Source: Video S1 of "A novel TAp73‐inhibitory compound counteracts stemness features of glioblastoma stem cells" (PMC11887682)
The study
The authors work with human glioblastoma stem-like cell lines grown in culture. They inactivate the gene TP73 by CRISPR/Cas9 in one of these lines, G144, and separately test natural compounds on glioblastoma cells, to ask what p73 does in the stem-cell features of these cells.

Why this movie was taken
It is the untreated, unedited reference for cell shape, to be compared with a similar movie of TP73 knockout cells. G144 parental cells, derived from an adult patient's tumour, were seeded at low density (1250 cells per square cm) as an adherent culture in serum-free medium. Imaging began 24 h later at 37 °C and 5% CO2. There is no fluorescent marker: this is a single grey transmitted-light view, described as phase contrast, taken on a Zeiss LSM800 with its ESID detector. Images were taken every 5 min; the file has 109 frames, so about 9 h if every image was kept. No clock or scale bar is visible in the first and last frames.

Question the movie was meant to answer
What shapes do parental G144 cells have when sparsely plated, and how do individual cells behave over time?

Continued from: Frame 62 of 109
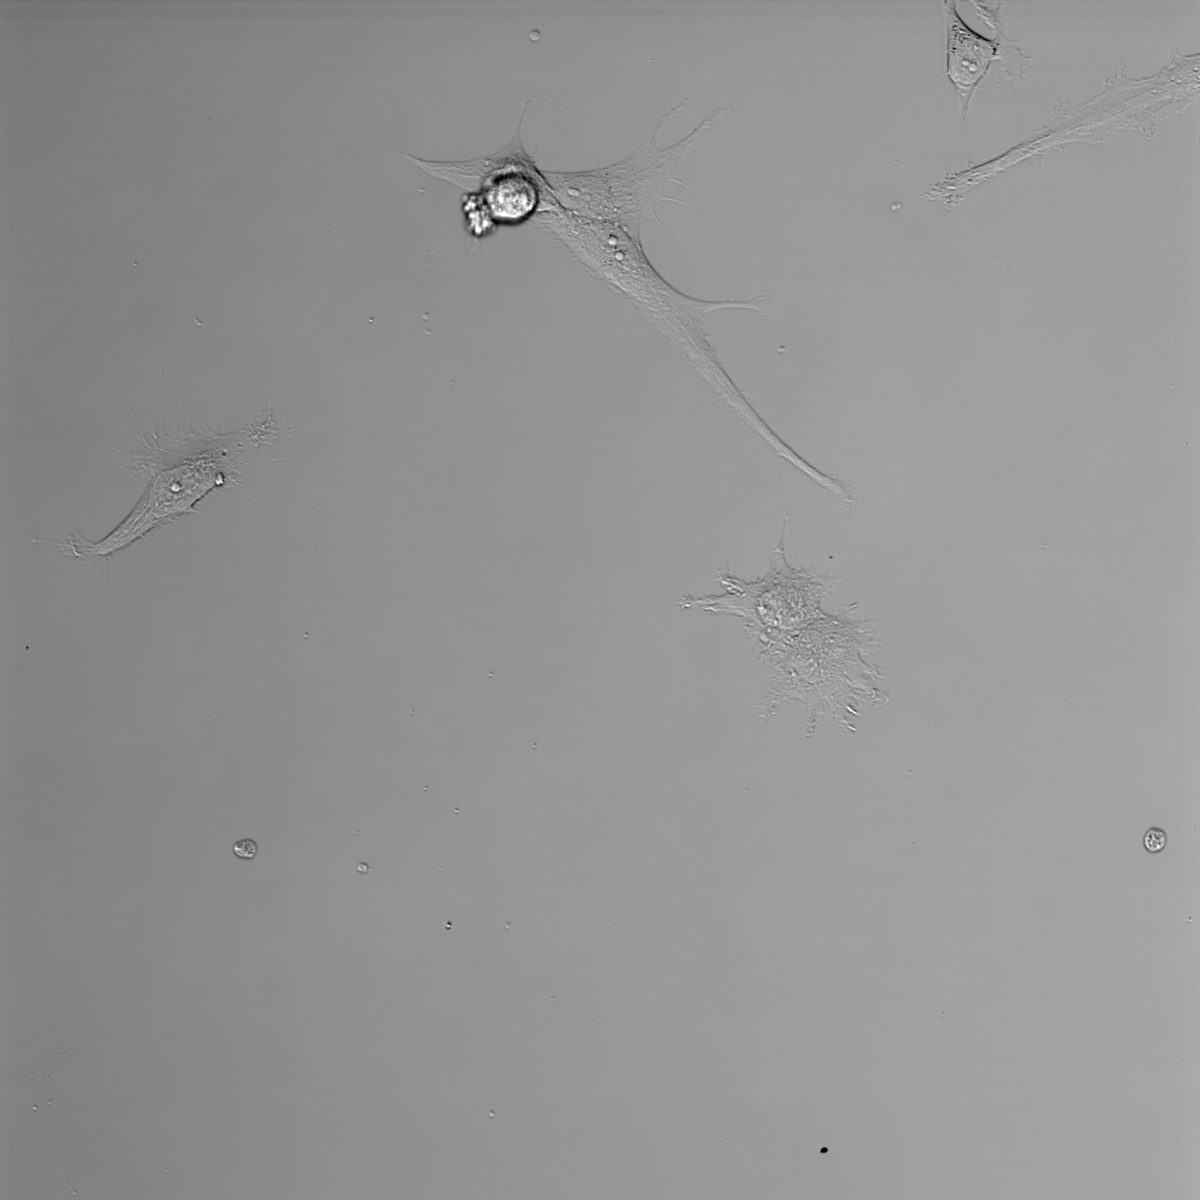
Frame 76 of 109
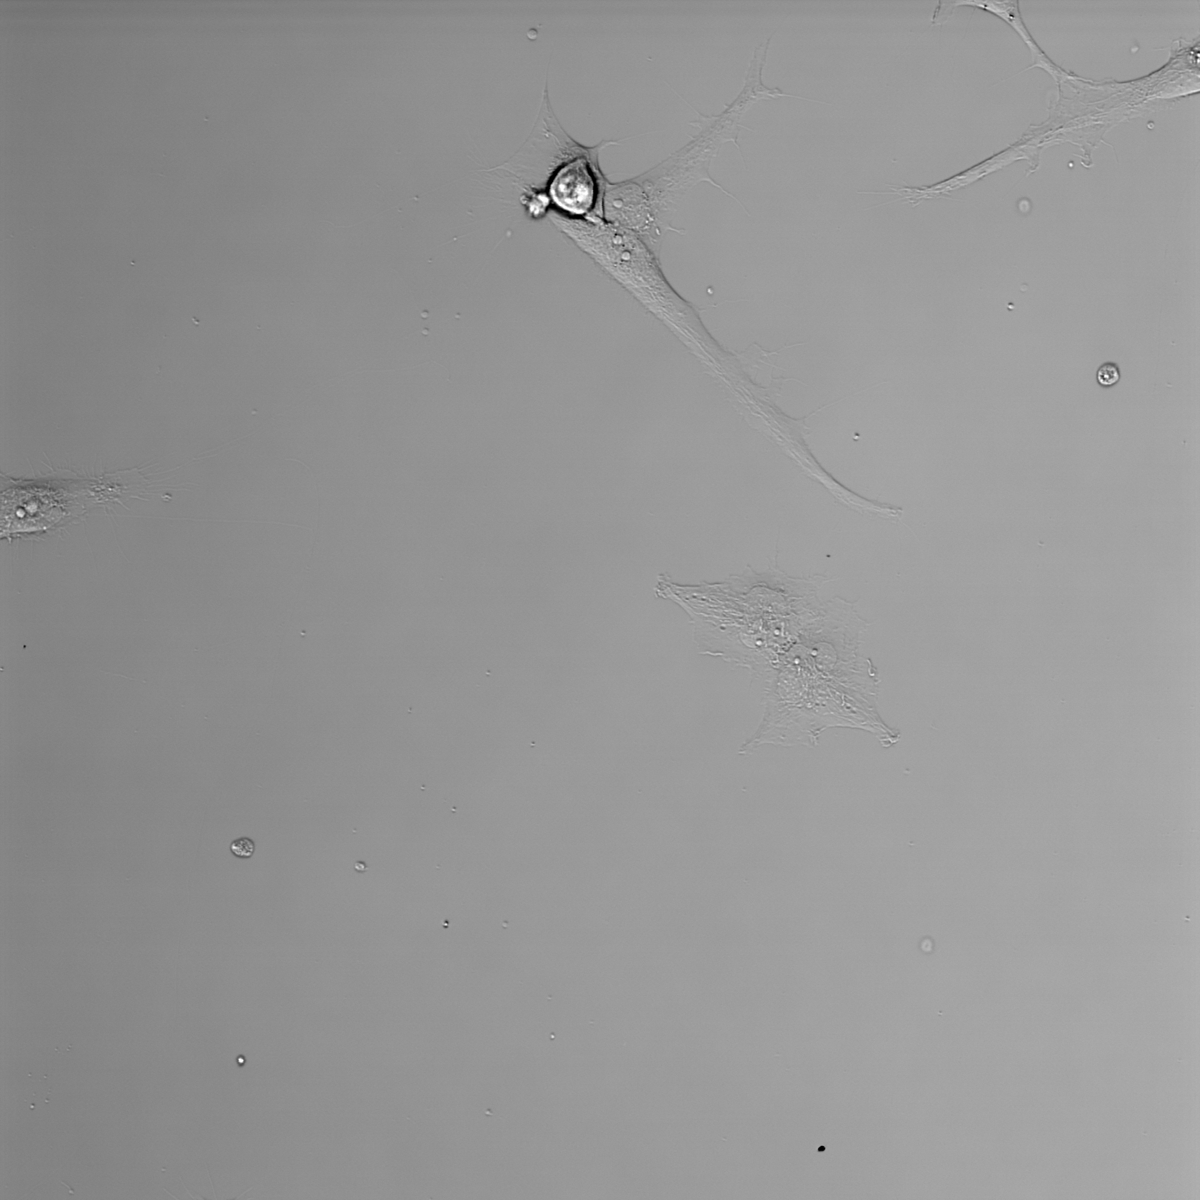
The flat cell's two daughters finish re-spreading and begin to polarise. Over about 70 min their filopodia-rich margins give way to a broad, thin sheet with smooth, inward-curving edges between opposite points, one of which already existed as an arm. Mature adhesions probably gather at those points while actin cables bear tension between them. The daughters still overlap, so neither one's final shape is certain.

The multipolar cell re-contacts its neighbour: it becomes triangular, extends an arm to the neighbour's process, then moves its body out of view while the arm stretches into a thin tether. The earlier separation was therefore temporary, although overlap could imitate adhesion.

The two cells from the re-spread sphere become distinct from the elongated cell, a dark boundary marking where they overlie it. One extends a long forked branch away from the spheres while the other draws in its side arm. The elongated cell advances its tip and loses the side branch on its shaft, so each cell is selecting among its own protrusions. The left-hand cell migrates mostly out of view, trailing fine fibres.

The remaining sphere, rounded for over five hours, becomes slightly pear-shaped as its attached cluster shrinks, but neither divides nor spreads; prolonged arrest or decline remains likely.

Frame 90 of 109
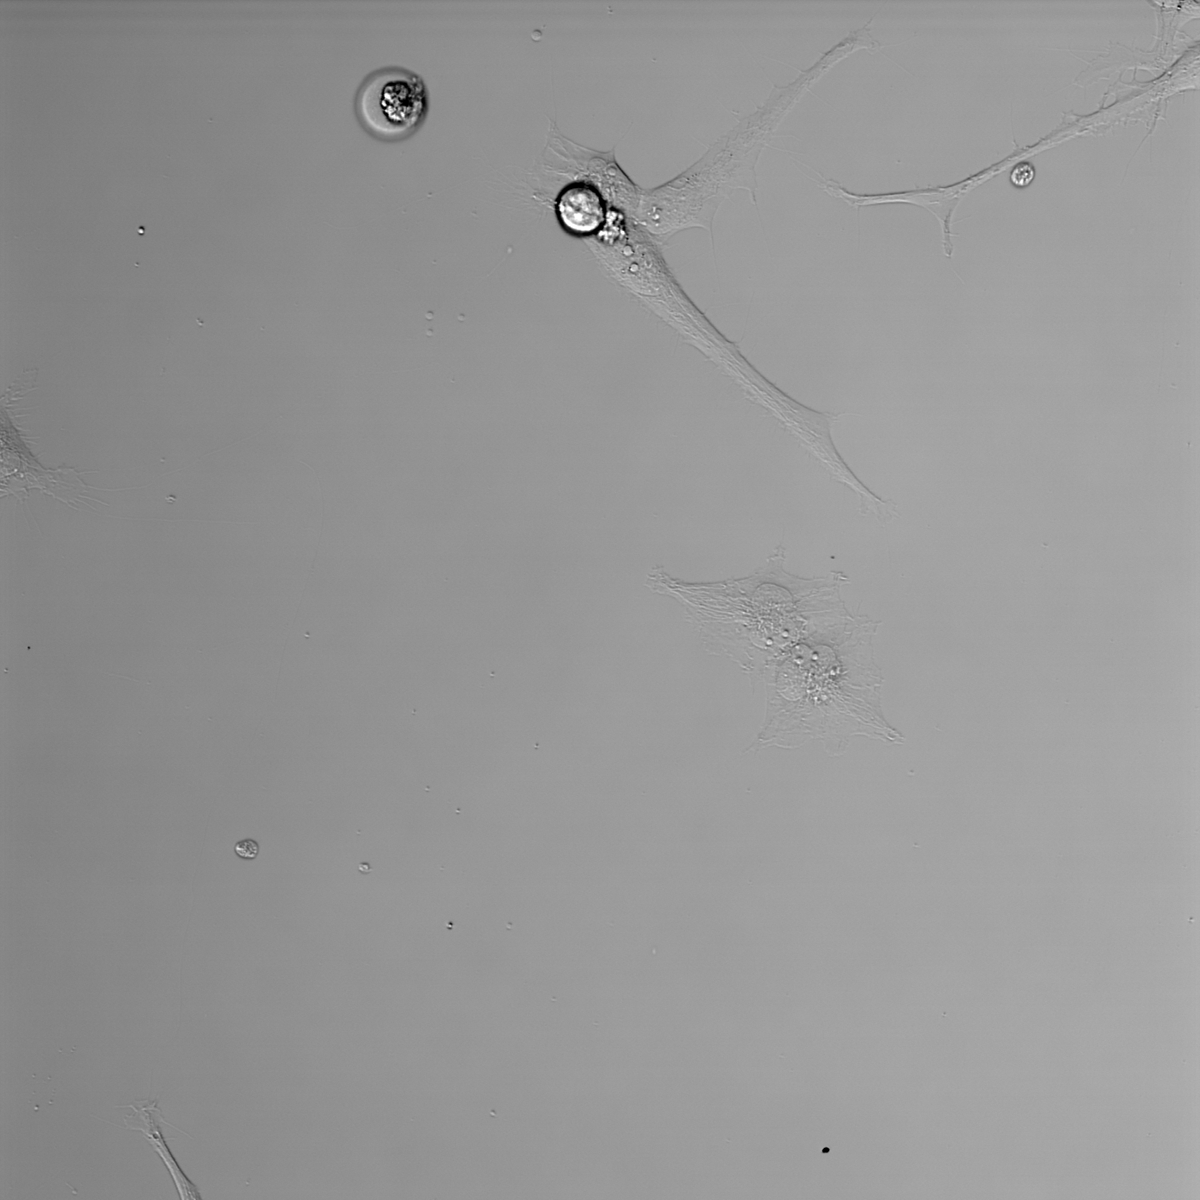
The remaining sphere loses its hold on its neighbours but still neither divides nor spreads. Its tethered, pear-like outline gives way to a smooth ball within the last 25 min or so, as its blebby cluster swings to the opposite side. The pair has probably rolled together as anchorage failed; after more than six and a half hours round, prolonged arrest or decline still fits best. A swollen, transparent cell with its granular contents collapsed to one side drifts through on the medium, resembling late, membrane-ballooned death, but it did not die here.

The forked branch lengthens markedly, carried by one sister of the re-spread pair; a nucleus-like oval with bright spots sits at its base, while the other sister keeps a fan with its own rounded inclusions behind the sphere. The elongated cell's own tip straightens, stalls and slightly retracts while a side branch broadens into a web.

The flat cell's daughters stay together, their two bodies now easier to distinguish. Several rounded outlines in each suggest lobed nuclei, though overlapping organelles could look similar. The tether into the top neighbour disappears early, and that neighbour's process advances and forks. A slender process from another cell enters the field.

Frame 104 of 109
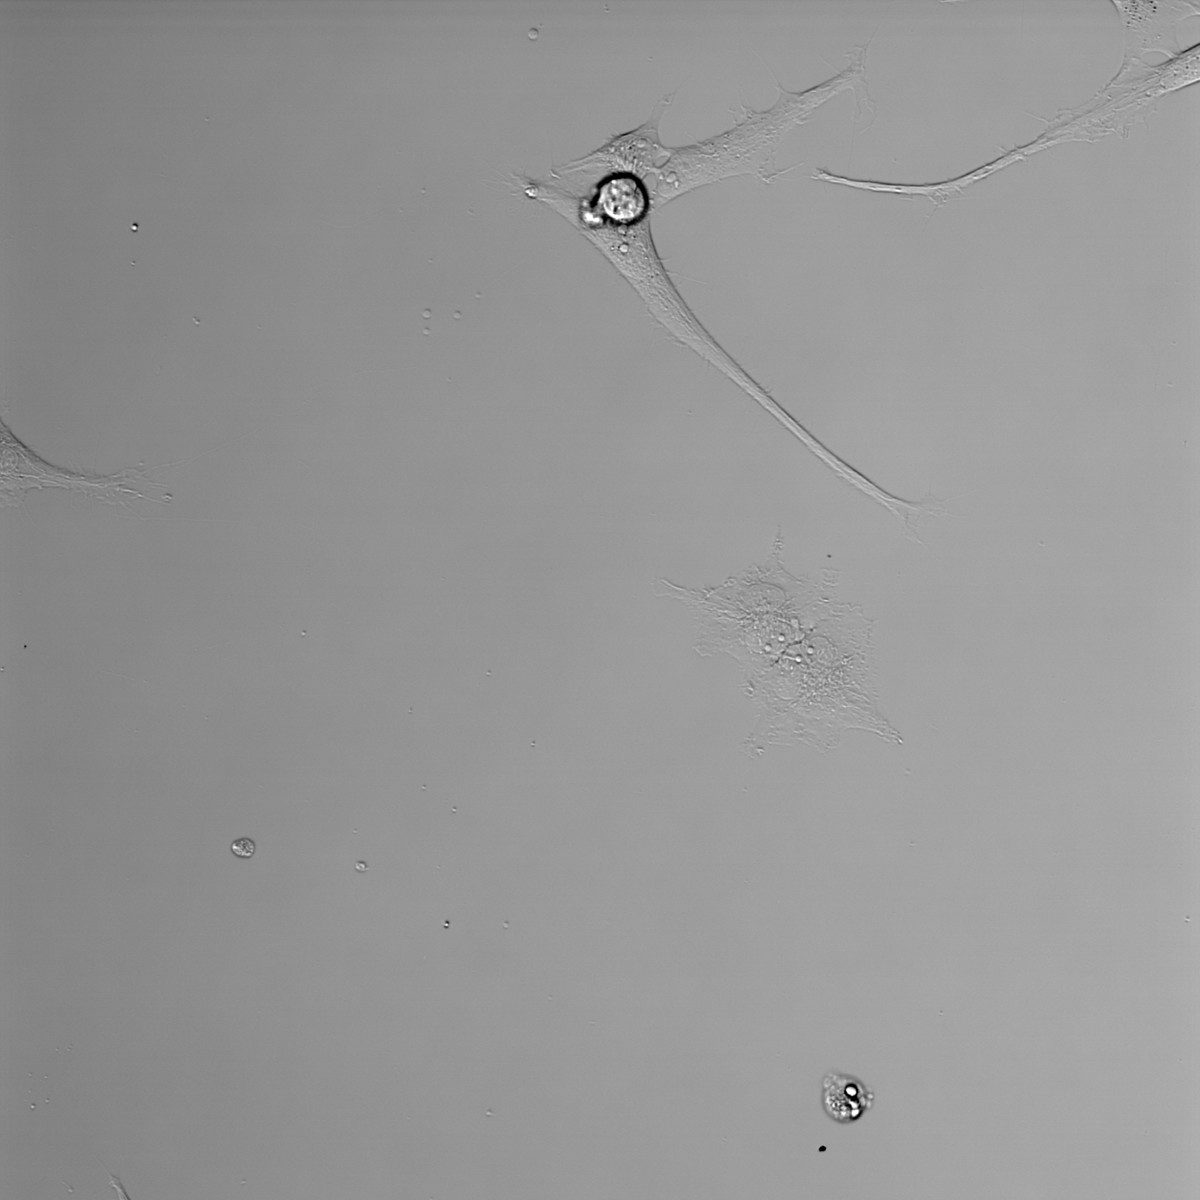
The elongated cell becomes bipolar again. It pushes a new arm out behind its body, past the sphere, carrying a small refractile particle on its tip, while its long process first loses the web near its end and stands briefly blunt, then narrows and advances. Web tension was probably released as side adhesions let go, freeing actin and membrane for the ends, so the earlier stall was a pause.

The sister cell lying behind the sphere contracts its body into a granular mound within about 25 min and then flattens again, while the other sister keeps its broad branch, slightly shortened at the tip, with its bright nuclear spots near the base. Small gaps open between the two, so their bodies are now drawing apart while strands still join them.

The unresolved sphere, rounded for over seven hours, looks ragged midway and then smooth again as it rolls with its cluster; it neither divides nor spreads.

The flat cell's daughters remain together, withdrawing their side arm and regaining spiky, filopodia-rich margins, so their smooth-edged shape was not final. The top neighbour drops its side fork, keeping one curved tip, and the cell at the left edge extends a process into view. A granular, probably dying cell drifts in near the end.

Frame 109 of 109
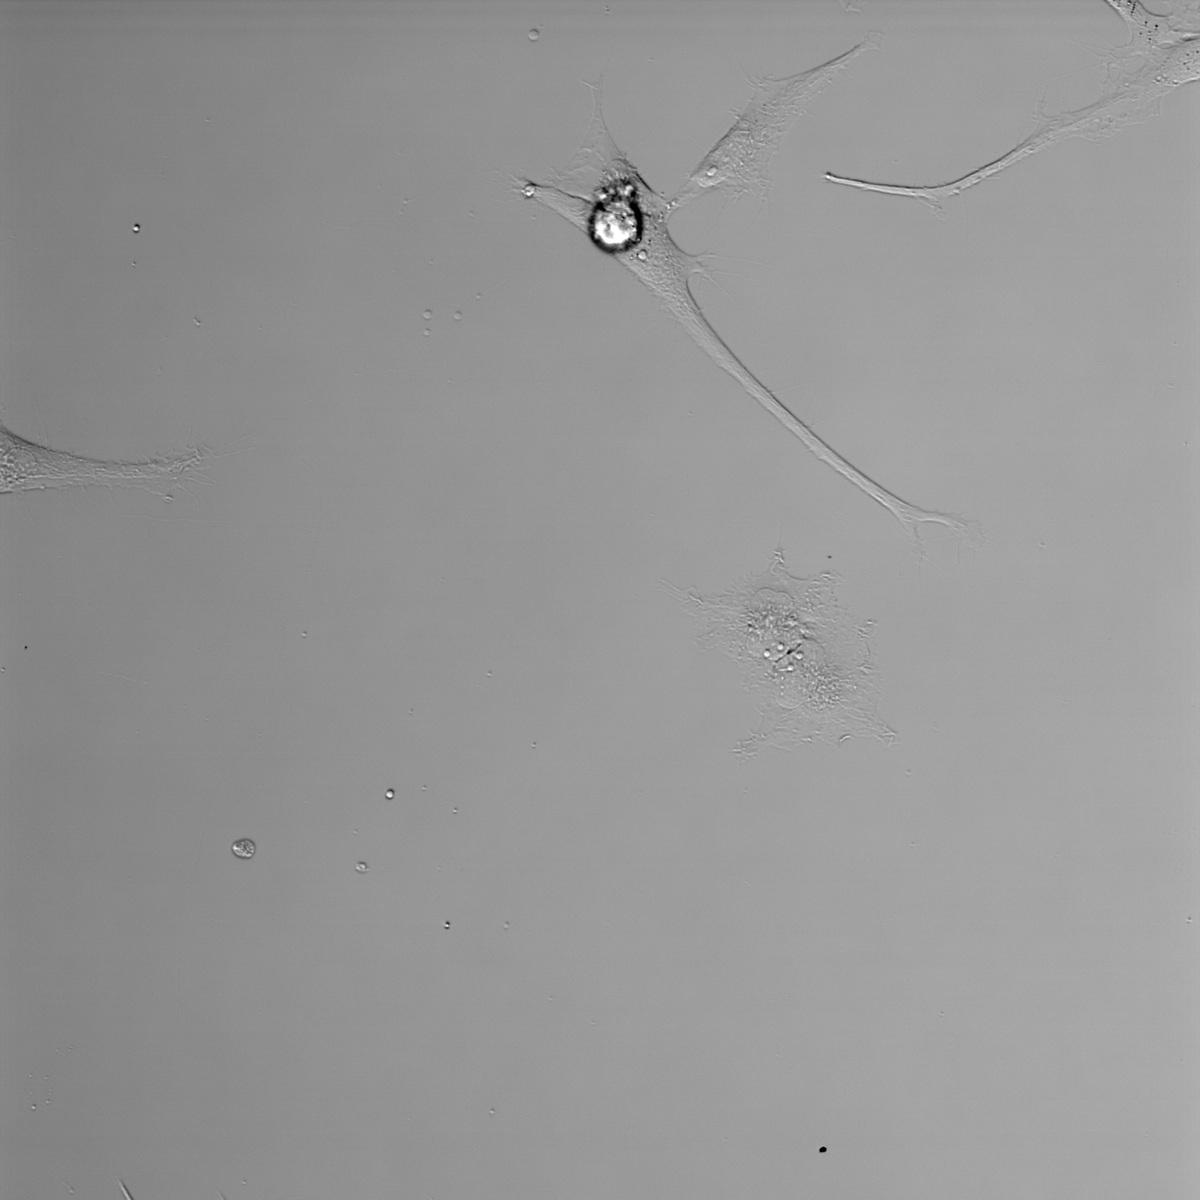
The two cells from the first sphere pull apart within about 25 min, nearly six hours after they formed. The broad base of the branch pinches to a beaded neck, the nucleus-like oval with its bright spots moves outward into the now leaf-shaped branch cell, and the other cell sends out a new, fine arm away from the elongated cell. Sharp, taut edges suggest actomyosin tension. One cell shifting its body into its branch could look similar, but the earlier side-by-side bodies and the boundary between them favour sisters separating. The neck still joins them; it could be a stretched contact or a persistent midbody bridge.

The other sphere, round for over eight hours, turns ragged as granular lobes gather on its upper side. These could be fresh blebs or its cluster rolling over; its fate stays unresolved. The elongated cell's tip advances and splays, and a side spike sprouts near its body. The flat cell's daughters withdraw arms into a compact star, and the floating cell drifts away.

These parental cells end the movie much as they began: often elongated, but repeatedly rebuilding their shape.

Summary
Sparse G144 cells keep rebuilding their shape, probably as actin extends protrusions, microtubules stabilise some and myosin retracts others; no molecule is labelled. The elongated cell held a long process for all 9 h, while its rear arm withdrew by about 3 h and regrew by 8.6 h. A touching pair pulled apart by 1.7 h, and both cells migrated mostly or wholly out of view. The stationary flat cell rounded up just before 3.9 h, aligned a metaphase plate, divided by about 4.7 h and re-spread as two daughters, which stayed together to the end. A cell already round at the start, with a plate-like band, blebbed at about 3 h and almost certainly divided: two blebby bodies appeared side by side, re-spread by 3.9 h with a boundary between them, and pulled apart to a thin beaded neck at 9 h. A second cell rounded by about 0.7 h and stayed round to the end, over 8 h, without dividing or spreading; its fate is unresolved.

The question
Parental G144 cells are mostly elongated or spindle-like with long thin processes (frames 1, 21, 90, 109), but also multipolar (21), triangular or broadly flat (1, 62), and they round up at division. Individual cells switch among these forms within tens of minutes to hours: the multipolar cell keeps exchanging arms and makes, breaks and remakes contact with a neighbour's process, and the left-hand cell alternates between spindle and spread. Some migrate out of view; others move little, and the elongated cell largely keeps its axis. The movie answers clearly for the range of shapes and partly for behaviour, because few cells are followed, several leave or overlap, and one field gives no frequencies. It cannot by itself show what p73 does.

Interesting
First, the metaphase plate turned by about 40° within some 10 min before division (between frames 48 and 62). Retraction fibres may orient the spindle, as proposed in other cultured cells (PMC7521479). I am sure of the rotation, not the cause. Micropatterned substrates, laser-cut fibres and dynein inhibition with labelled tubulin would test it.

Second, time spent round differed greatly between neighbours: about 50 min from rounding to two daughters in the flat cell, about 3 h from the start of the movie to division in the first sphere, and over 8 h without division in the other. That sphere showed a plate-like bar shortly before 4 h and then lost it, and it carried a blebby cluster throughout. Mitotic arrest, exit without division, failed adhesion or slow death could explain it; I slightly favour arrest or decline. Labelled histone H2B with a caspase reporter would separate these, and more fields would show how common it is.

Third, the flat cell's daughters stayed in contact for over 4 h and the first sphere's probable daughters for nearly 6 h, still joined by a neck, whereas the touching pair of unknown lineage separated by frame 21. Sisters may adhere longer or still share a midbody bridge. This is a tentative reading from very few pairs. Lineage tracking with membrane and midbody markers, plus N-cadherin blocking, would test it.

